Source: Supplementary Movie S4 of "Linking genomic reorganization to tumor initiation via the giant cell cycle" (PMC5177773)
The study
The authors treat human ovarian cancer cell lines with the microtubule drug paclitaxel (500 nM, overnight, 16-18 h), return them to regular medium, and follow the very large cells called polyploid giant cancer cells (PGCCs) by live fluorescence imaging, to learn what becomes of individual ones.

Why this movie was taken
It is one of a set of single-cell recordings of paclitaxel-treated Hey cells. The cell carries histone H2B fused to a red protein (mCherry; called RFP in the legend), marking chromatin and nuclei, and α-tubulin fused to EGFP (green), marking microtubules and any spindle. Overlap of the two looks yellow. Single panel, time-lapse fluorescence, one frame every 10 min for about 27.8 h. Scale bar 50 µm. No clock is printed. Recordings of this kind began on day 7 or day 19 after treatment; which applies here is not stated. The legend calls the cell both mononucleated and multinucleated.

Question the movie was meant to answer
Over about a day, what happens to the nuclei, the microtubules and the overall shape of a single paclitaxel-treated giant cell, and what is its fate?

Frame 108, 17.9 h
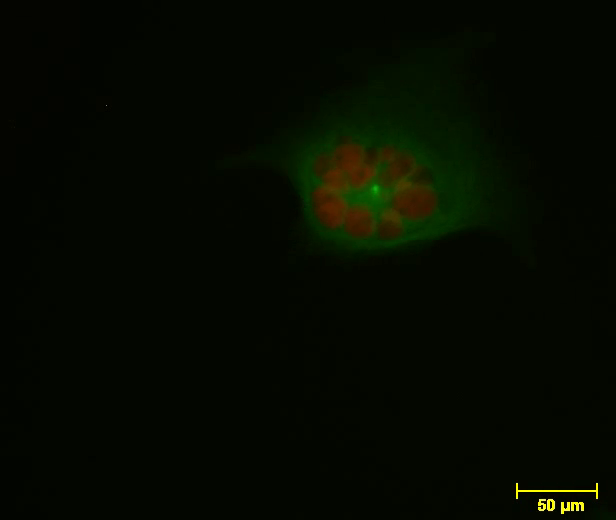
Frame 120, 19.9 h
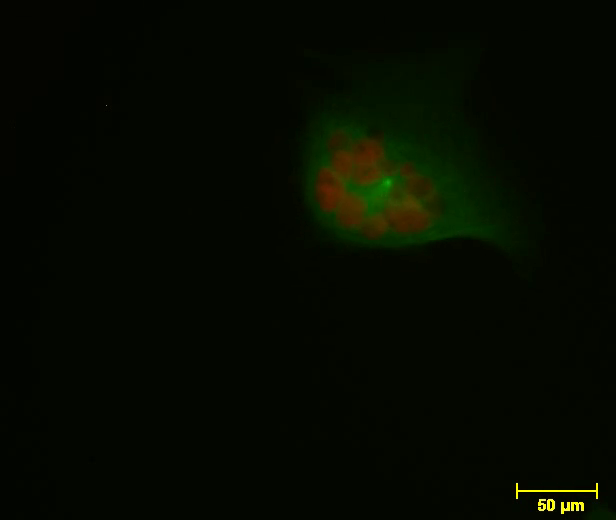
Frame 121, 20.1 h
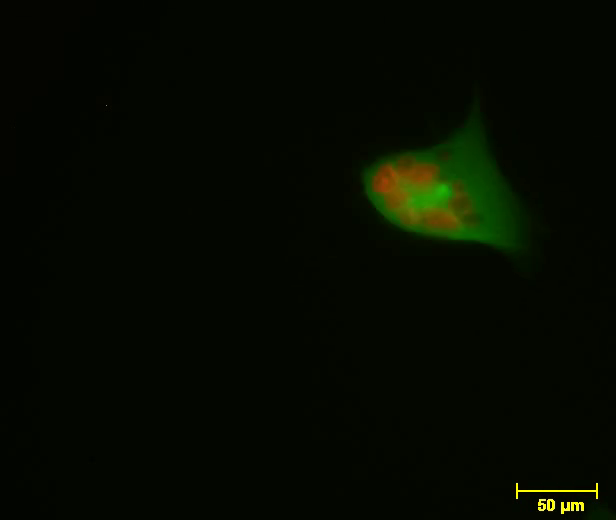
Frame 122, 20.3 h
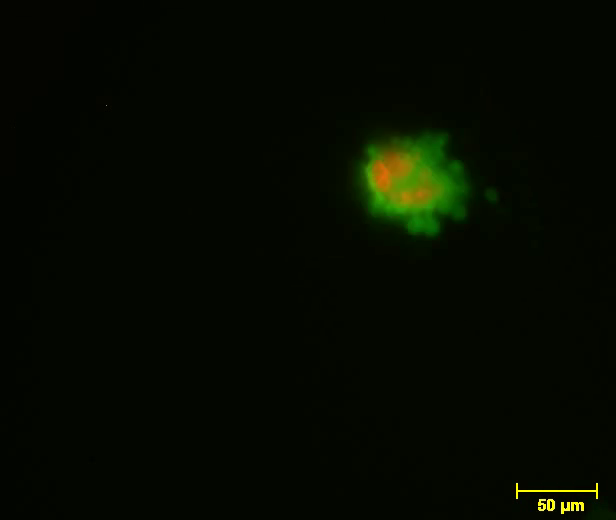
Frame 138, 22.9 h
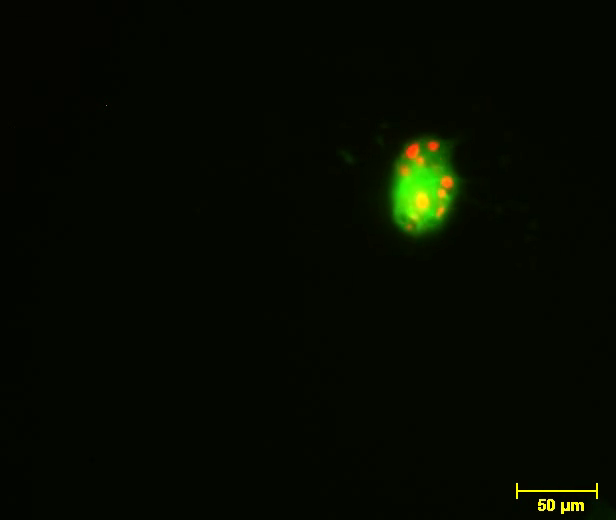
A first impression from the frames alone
Organised tubulin bundles appear in the dying cell after the interphase focus is lost from view. Seen: the focus cannot be resolved at 20.3 h, yet bundles radiate and cross the body at about 21.1-22.4 h, clear at 21.4 h, and a margin-rich tubulin pattern follows by 22.9 h. Total tubulin is kept in the notes. Known: some apoptotic cells build a late microtubule network that supports the plasma membrane. Inference: this could be such a network, or paclitaxel-stabilised interphase microtubules that blebbing and blur hid. It may explain the smooth outline and lack of visible leakage.

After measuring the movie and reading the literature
Tubulin fibres reappear in a dying giant cell
In the one dying giant cell filmed, straight tubulin fibres become visible about an hour after it starts to collapse and bubble, just before its outline turns smooth; this resembles a microtubule network already described in other apoptotic cells, but hidden older fibres are not ruled out.

What is missing comes first. There is one dying cell (1 of 1), none recognised in the five other movies opened, and no z-stack, fast imaging, centrosome marker, dye or drug-free apoptosis. True re-growth of microtubules, and any protection of the membrane, are therefore untested.

The cell is a paclitaxel-treated Hey giant cell whose nuclei surround one bright tubulin focus. Near 20 h it contracts and blebs. Chromatin goes from separate nuclei to rings and then compact balls, which fits apoptosis; dividing cells in S1 and S2 round up and recover instead.

Straight tubulin spokes do become visible. They emerge about 20.9 h, are sharpest at 21.3-21.4 h, cross the body and reach its corners. A filter demanding a continuous 17 um ridge brighter than both flanks scores 0.026 at 20.6 h and 0.155 at 21.3 h, and the line then turns gradually over later frames. Green is unsaturated until frame 137 and its total changes little. By frame 130 the outline is smooth.

Several measurements weaken the story. The trough lasts two frames; before it, at 20.3-20.4 h, a bright edge and a compact tubulin bar score high. A second line filter shows no comparable trough and scores highest late, without body spokes. Radial alignment and ring correlation do not single out the bundle frames. Fine detail also increases as the bundles appear, so focus or flattening may contribute. Tubulin is not margin-rich at 22.9 h: brightness rises steadily from rim to core.

The best account, at about 0.6, is the known apoptotic microtubule network: early loss, contraction, reassembly, with centrosome proteins cleaved by caspases. In its favour, blebs stay resolved during the gap, so gross defocus is not the reason. The main rival, at about 0.3, is older microtubules that persisted and were hidden by the rounded, blebbing body.

The source paper, read by passages, says only that such cells died by apoptosis. Figure 2, from the same live experiment, does not show this death, and Supplementary Figure S1 is flow cytometry. Figures 1 and 3-6 were known by text or legend, not opened.

The nearest paper opened, PMC5713361, already describes the phenomenon. What remains is one example in a giant cell, with a roughly radial look where that review expects a non-radial, submembranous array. The look is visual only and could mean a surviving centre or simply the old array. A z-stack at 1-min steps with a centrosome marker would decide.

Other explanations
(a) Persistent interphase microtubules or focus hidden by rounding, blebs and out-of-focus light, then revealed as the cell flattens: about 0.3. FOR: 10-min steps, no z-stack supplied; bright bar at frame 123 and bright centre at 124; spokes converge on one bright region; no trough in the second filter. AGAINST: near-absence of long ridges at 124-125 while blebs stay resolved. Residual paclitaxel stabilisation is possible; if recording began on day 7 or 19, the drug had been removed about a week or more earlier.
(b) Membrane folds or retraction ridges filled with soluble tubulin: about 0.05 as the whole cause, more likely for the corner tips. AGAINST: spokes cross the interior.
(c) Spindle of an abnormal mitosis: about 0.03. AGAINST: nuclei still separate at blebbing onset, ring then ball chromatin, no re-spreading; dividing cells in S1 and S2 recover.
(d) Bleed-through, compression or display artefact: about 0.02. AGAINST: bundles do not copy red fragments, though green/red correlation is moderate (0.37-0.38 at 128-130; 0.46 and 0.54 at 124 and 126); no green saturation before 137.

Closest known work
Nearest opened: PMC5713361, a review of the apoptotic microtubule network. Same: early microtubule loss, contraction, then reassembly in the execution phase, linked to shape and membrane integrity. Differs: in the passages read, no giant multinucleated cell, and the network is described as non-radial and beneath the membrane.
PMC5948218 (opened by passages): same, centrosomal microtubules disassemble early and acentrosomal ones assemble later; caspases cleave pericentrin and SAS-6; paclitaxel-treated cells are mentioned. Differs: in the passages read, centrosome-protein cleavage and blots, not a live tubulin series.
Left as new: one live example in a multinucleated giant cell, with a roughly radial look. Not opened: Moss et al. 2006 and Sanchez-Alcazar 2007 (seen as references); PMC11084142 and PMC13455339 (search list only).

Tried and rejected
Radial alignment, ring-to-ring correlation and a second oriented line filter did not separate bundle frames cleanly from blebbing, interphase or late frames; they count against a strong claim. Whole-cell contrast falls from 0.053 at frame 128 to 0.035 at 130, as blebs disappear. Margin enrichment was rejected. Leakage: green and red just outside the cell stay at about 8-9 and 4 counts over frames 122-164, which is not a permeability test. S5A was not opened, so tubulin-labelled apoptosis elsewhere in the set is not excluded.

